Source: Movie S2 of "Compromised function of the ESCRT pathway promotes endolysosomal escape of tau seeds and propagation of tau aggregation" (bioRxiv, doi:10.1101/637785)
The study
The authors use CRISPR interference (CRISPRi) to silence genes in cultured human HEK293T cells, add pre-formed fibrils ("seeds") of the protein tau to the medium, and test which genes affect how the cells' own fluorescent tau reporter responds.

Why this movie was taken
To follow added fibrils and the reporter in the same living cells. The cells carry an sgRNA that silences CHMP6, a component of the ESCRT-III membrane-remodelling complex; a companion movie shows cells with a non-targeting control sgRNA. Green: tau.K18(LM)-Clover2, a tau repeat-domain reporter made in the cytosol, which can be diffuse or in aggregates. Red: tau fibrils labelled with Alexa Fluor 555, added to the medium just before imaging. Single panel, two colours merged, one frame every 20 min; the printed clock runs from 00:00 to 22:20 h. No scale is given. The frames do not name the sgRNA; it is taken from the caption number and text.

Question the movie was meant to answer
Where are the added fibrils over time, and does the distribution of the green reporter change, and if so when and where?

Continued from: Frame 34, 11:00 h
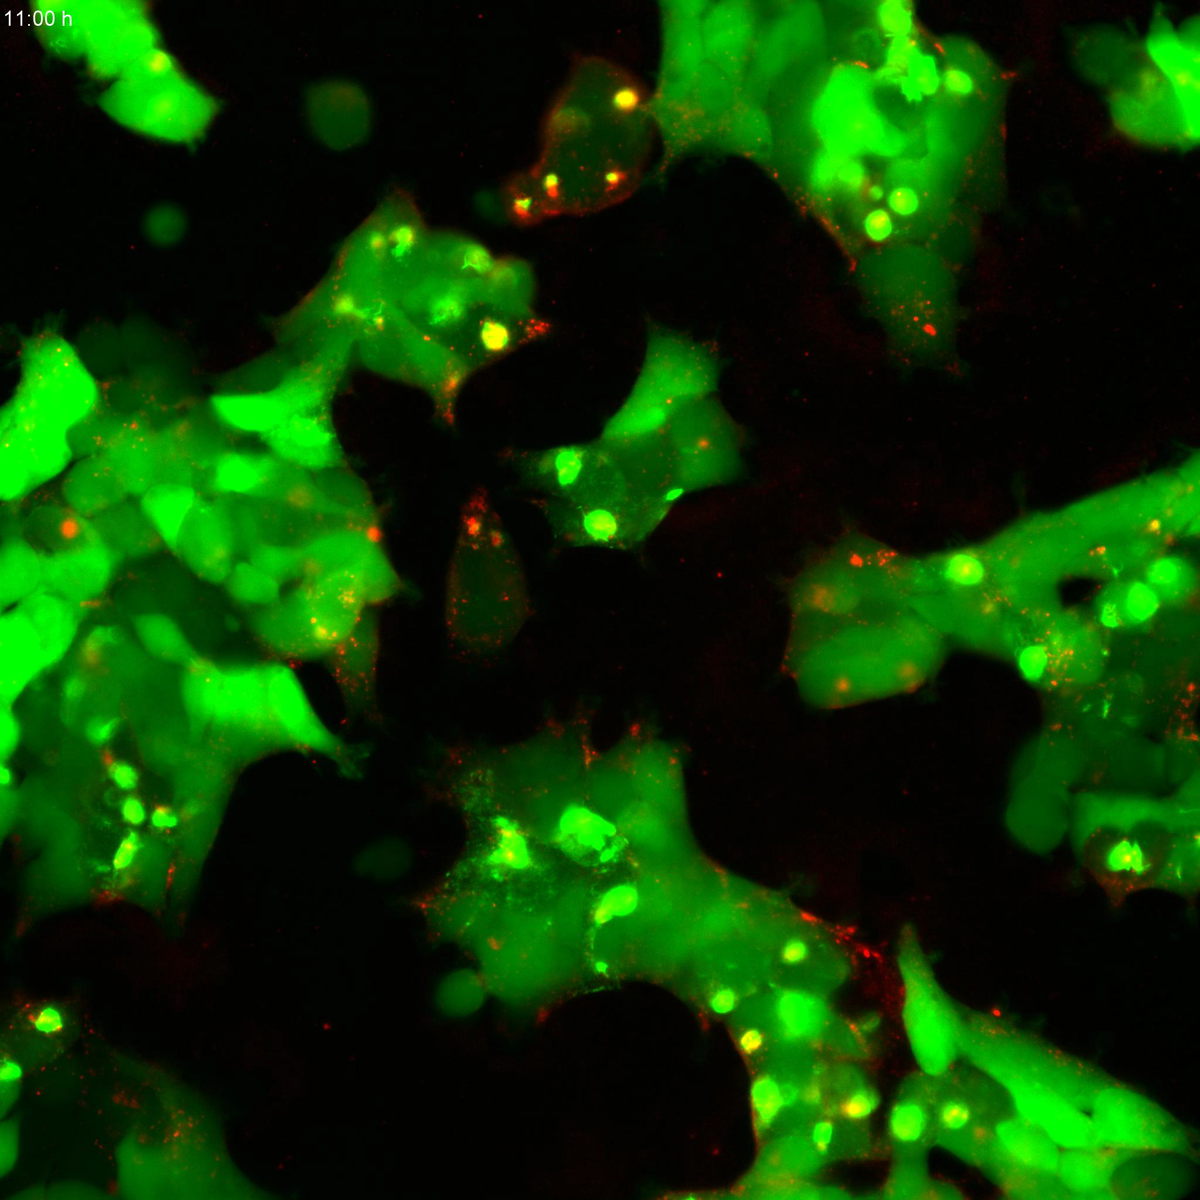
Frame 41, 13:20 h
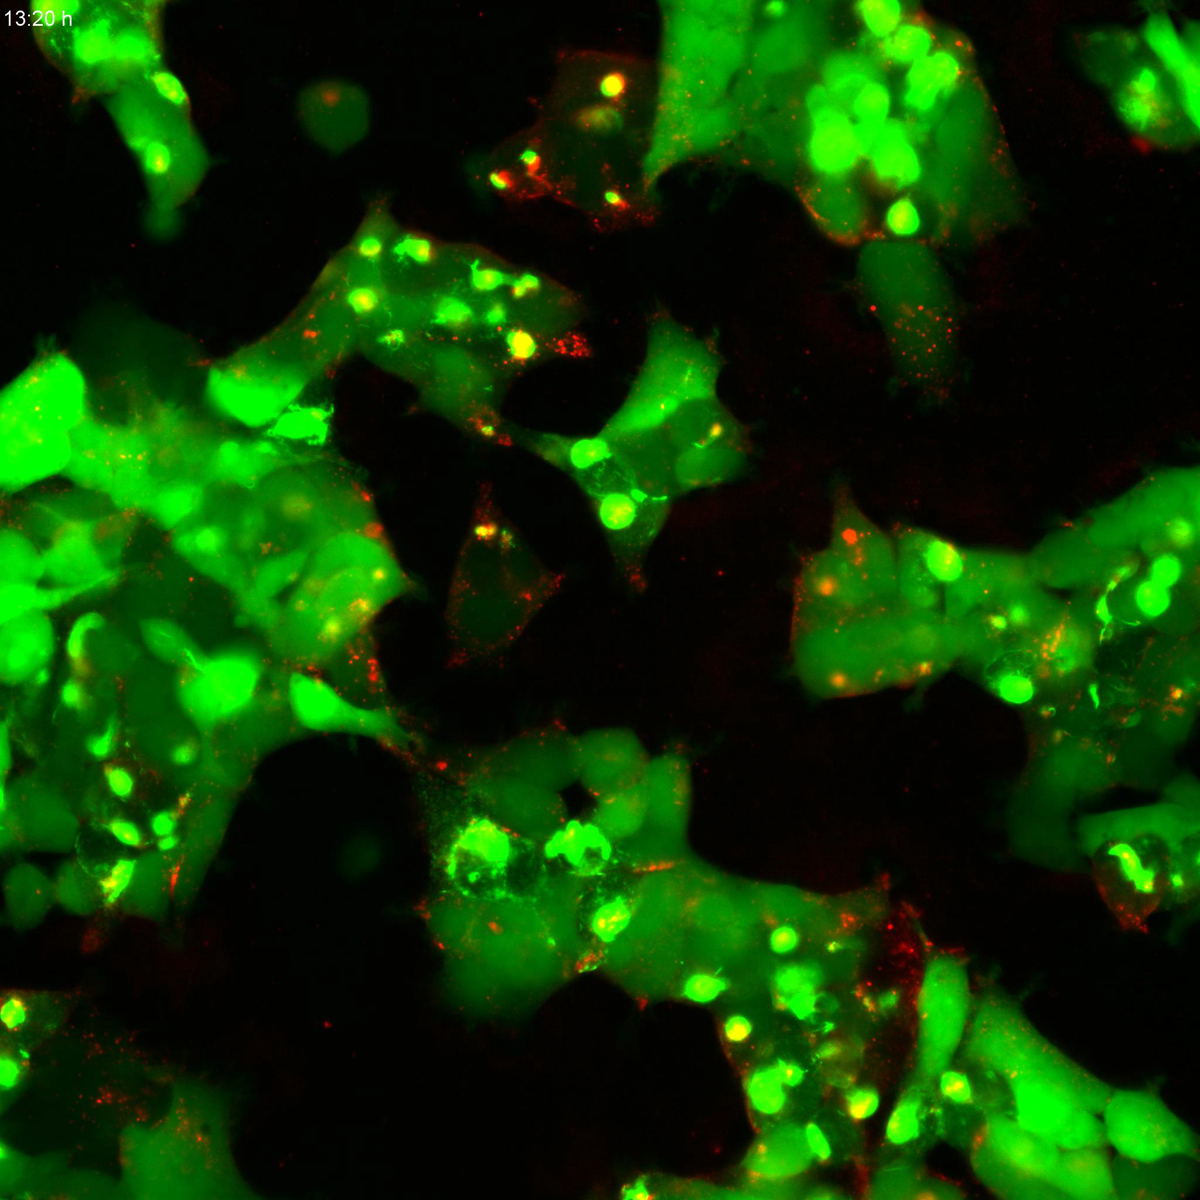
Seeded aggregates are now growing in cells that had only begun to convert. In the lone cell, the reporter foci on the fibril cluster enlarge about fivefold in area between 11:00 and 13:20 h and fuse into brighter bodies, while its already dim cytoplasm falls slightly, as expected if they draw on a small pool. The dim cell below the right upper island still carries only fibril puncta, now more scattered, so cells continue to differ.

The left island's interior starts to convert. One of its cells rounds up with small reporter foci by 11:20–11:40 h and is two bodies by 12:00–12:20 h, with focal reporter in both. Aggregates can thus pass through division, and the daughters need not be seeded afresh. Much of the rest of the island remains diffuse.

Soluble tau keeps draining elsewhere. In the upper island and the corner chain above it, cytoplasm dims as discrete inclusions stand out, although flattening may contribute. Inclusions also diversify: compact bodies persist, while fine threads or specks trace round outlines in the small cluster and right-hand chain. These are probably aggregates around nuclei: in another HEK293T tau biosensor, cytoplasmic aggregates form first and ring-like perinuclear ones follow (PMC12934672). No nuclear marker confirms it here.

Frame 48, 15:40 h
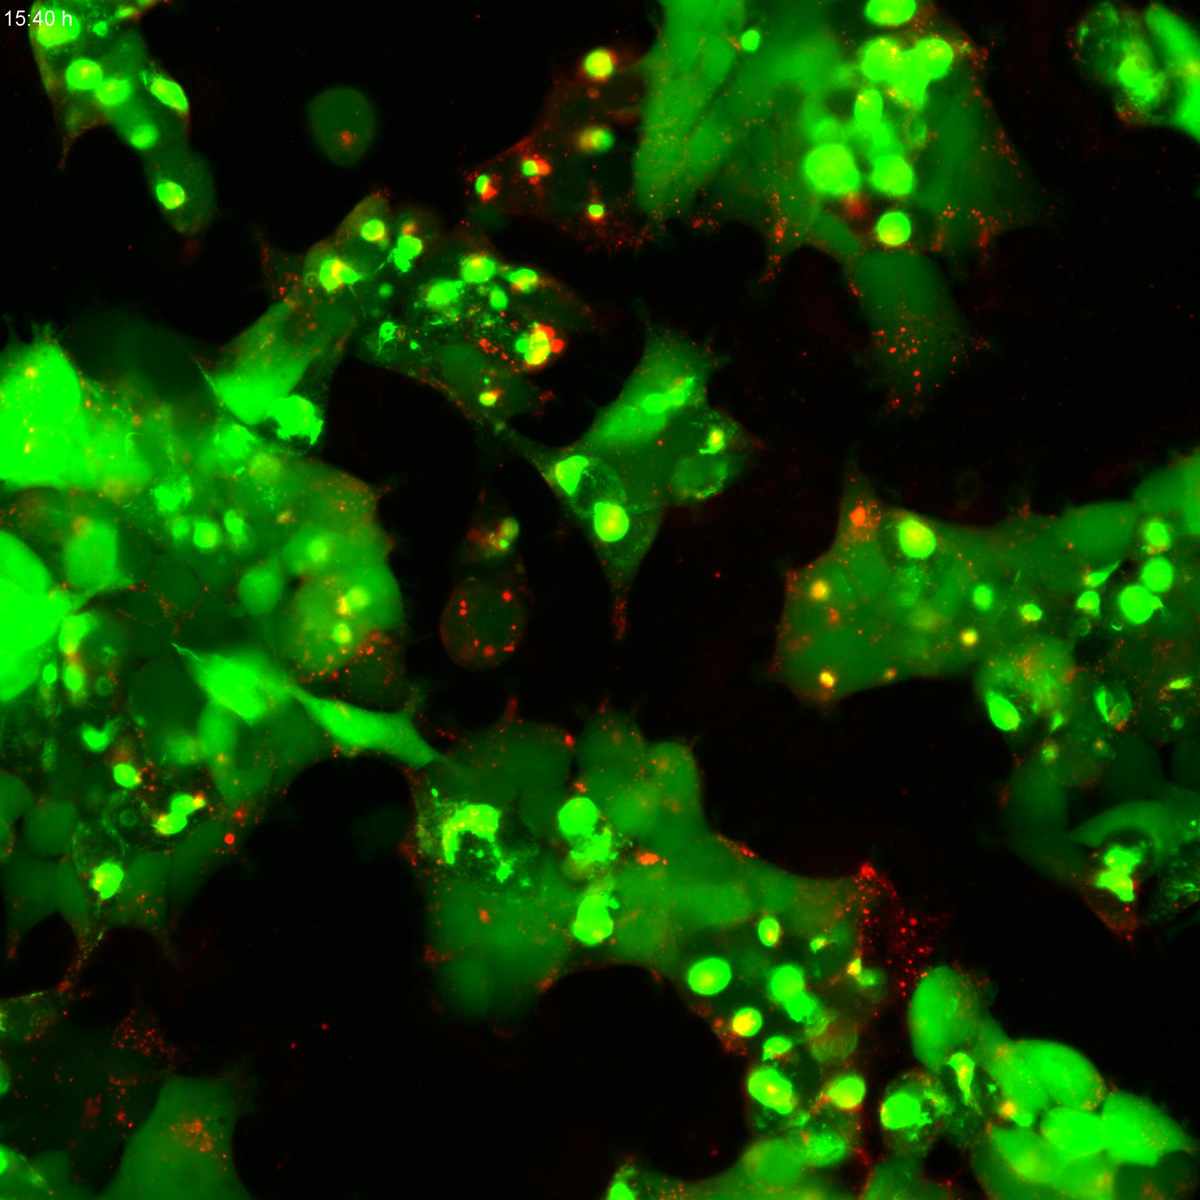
Seeded aggregation is now advancing through the left island: the foci in its interior consolidate into compact bright inclusions by 14:20–14:40 h, and a bright neighbouring cell, still smooth at 14:00 h, develops threads that grow into a tangled mass by 15:40 h. In the right-hand chain, fibril-rich spots gain reporter and become double-positive. In the small cluster, a cell with only a small focus at 13:20 h now has a larger inclusion and a fine bright rim. The corner chain's cytoplasm dims further around its multiplying inclusions, consistent with continued depletion of soluble tau.

Fibrils are also being redistributed. In the upper island, edge fibrils gather around an established inclusion by 15:20–15:40 h, probably as endolysosomes converge on the same region, though surface fibrils cannot be excluded. The lone cell retracts and rounds between 14:00 and 14:40 h, its fine fibril specks consolidating into brighter puncta. These puncta lack reporter while its double-positive cluster lies in a separate lobe, so fibrils within one cell can differ in access to tau. Division or stress could explain the rounding.

The cell below the right upper island still lacks reporter foci.

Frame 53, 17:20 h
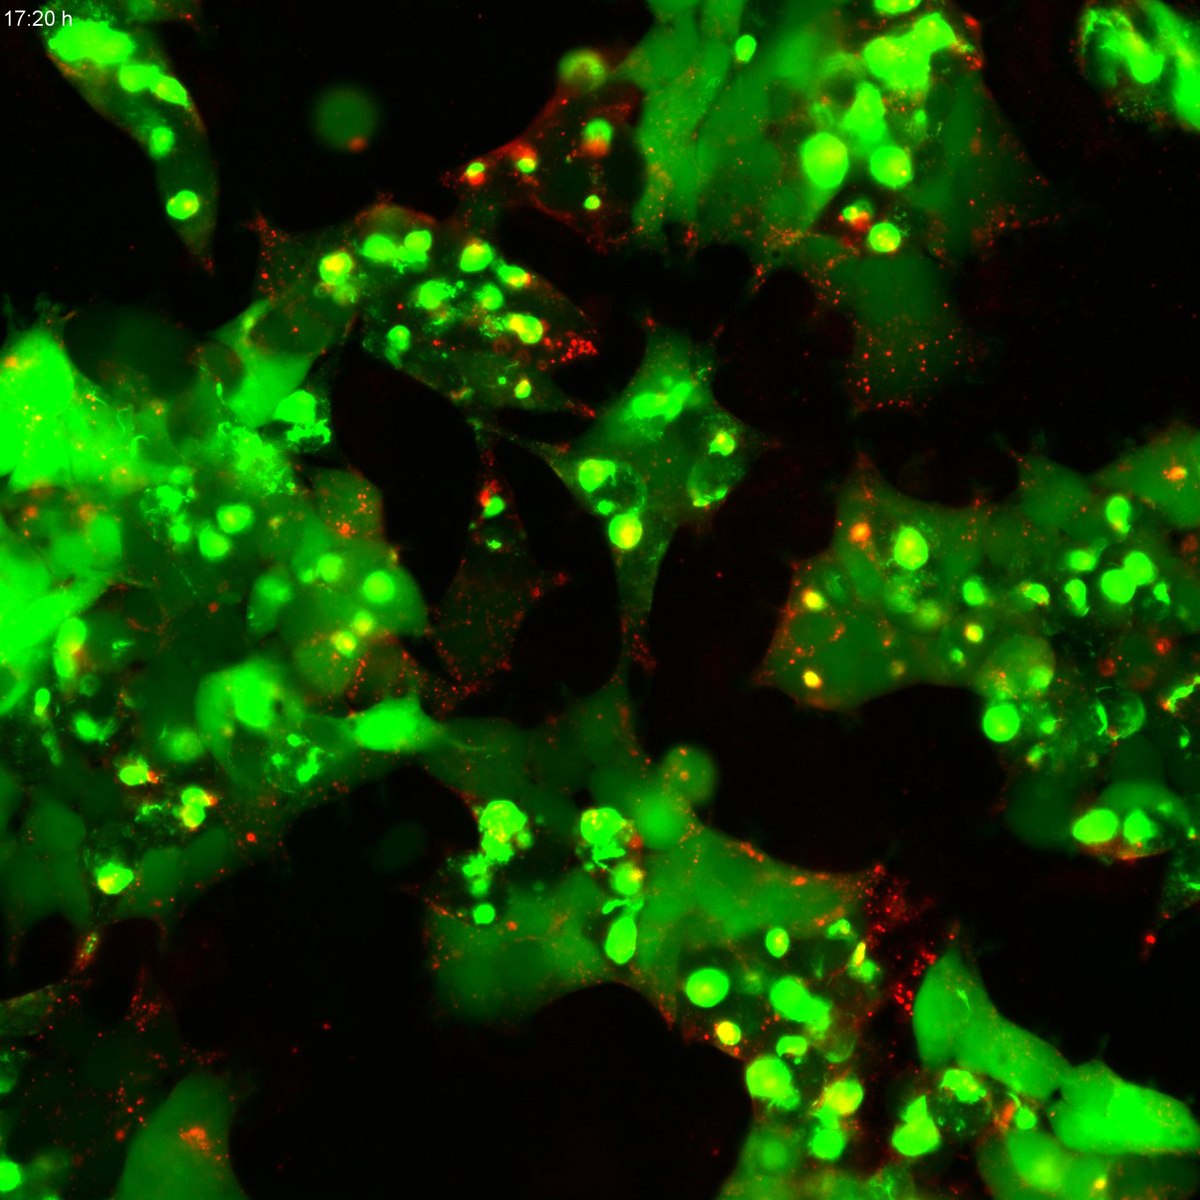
Aggregated tau now outlasts large changes in cell shape. At the left end of the lower chain, an inclusion-bearing cell rounds by 16:20–16:40 h, packing its reporter material into a thick arc, then flattens by 17:00 h with the inclusion resolved into several bodies. This could be attempted mitosis or transient detachment, as two daughters are not clear; its inclusions rearrange but do not dissolve.

Seeding also advances in the left island: in and beside a bright cell, uneven, streak-like reporter at 16:40 h gives way to discrete inclusions in dimmer cytoplasm by 17:20 h. A large soluble pool may allow such rapid recruitment, though cell overlap may contribute.

The lone cell re-spreads from 16:40 h, dispersing its fibril puncta into fine specks. Its double-positive cluster resolves into compact reporter foci beside a separate fibril clump, so most of its detectable fibrils are probably not in the aggregate core. In the upper island, fibrils likewise leave the inclusion for the cell edge by 17:20 h; their earlier gathering was transient. The cell below the right upper island remains diffuse.

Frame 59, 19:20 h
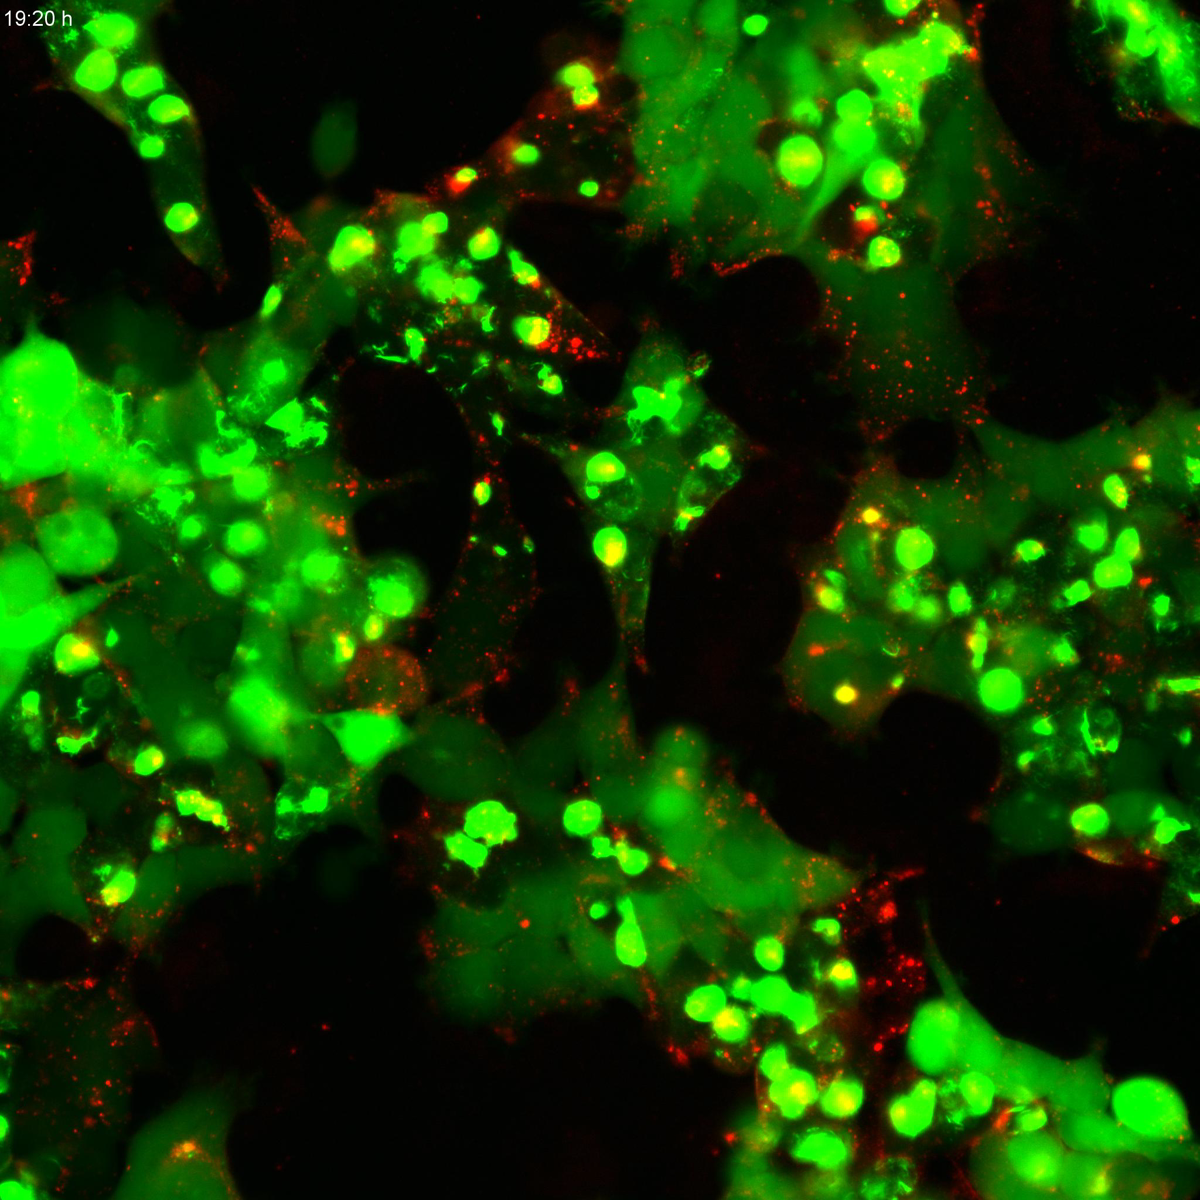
Aggregation is now leaving some cells with little visible soluble tau, and the inclusions themselves are changing form. Along the lower edge of the upper island, specks in an already dim cell become short rods and threads, distinct by 18:40–19:00 h, beside persistent compact bodies. Elongation or bundling of aggregates could produce these; cell thinning would also make them easier to see. In the corner chain, the bright cell at the top resolves into separate rounded inclusions in dim cytoplasm, fitting continued recruitment plus spreading. At the left island's right edge, a large rounded inclusion grows and sheds a halo of fine fragments.

The lone cell keeps its compact reporter focus, with several smaller ones nearby, while the adjacent fibril clump thins to scattered specks, so the aggregates do not depend on that clump staying intact.

Seeding remains uneven. A fibril-laden cell at the left island's edge rounds by 19:00 h, yet its many puncta show no matching reporter foci, and the cell below the right upper island stays diffuse. Many of their fibrils may still be enclosed or surface-bound. Two bright cells in the lower-right group round up, possibly for mitosis. One looks smooth; the other held a small focus with a trailing thread that condensed to a compact body by 18:20 h, so it enters rounding with an aggregate that its concentrated reporter then partly hides.

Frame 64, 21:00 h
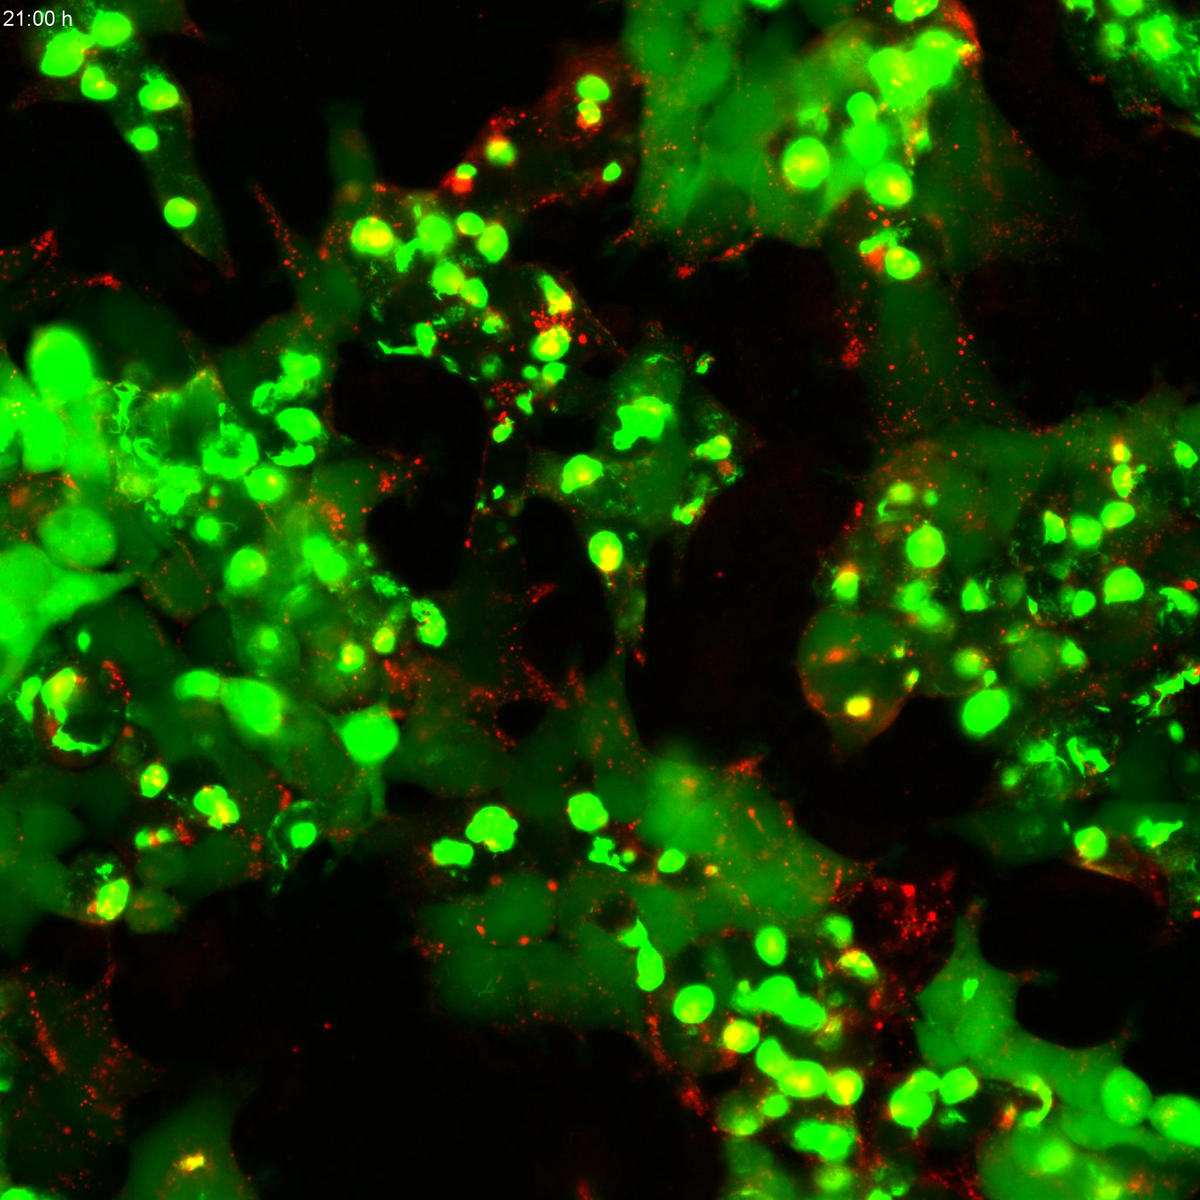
Existing inclusions are now surviving, and being reshaped by, cell movement and division. At the left island's right edge, the cell with the large rounded inclusion pulls outward by 20:00 h and flattens; by 21:00 h the inclusion is irregular, with a separate patch of fine fragments in dim cytoplasm. Spreading forces may have drawn it apart, though flattening also makes fragments easier to see. In the lone cell, the compact focus and its smaller neighbours travel steadily toward the upper island without dissolving, probably carried by cell contraction or migration. Fibrils in the upper island gather again around an inclusion, so this clustering is repeatable as well as reversible.

The fibril-laden cell that rounded at the left island's edge flattens by 20:00 h, scattering its puncta with no clear reporter foci. The cell below the right upper island also stays diffuse, so fibril load still does not predict conversion.

In the lower-right group, both rounded cells appear to divide. The one with an aggregate becomes two bodies by 19:40 h, and its compact inclusion stays in one of them while the other looks smooth, suggesting unequal inheritance. The second, with mostly smooth reporter, becomes two adjoining bodies by 20:40 h.

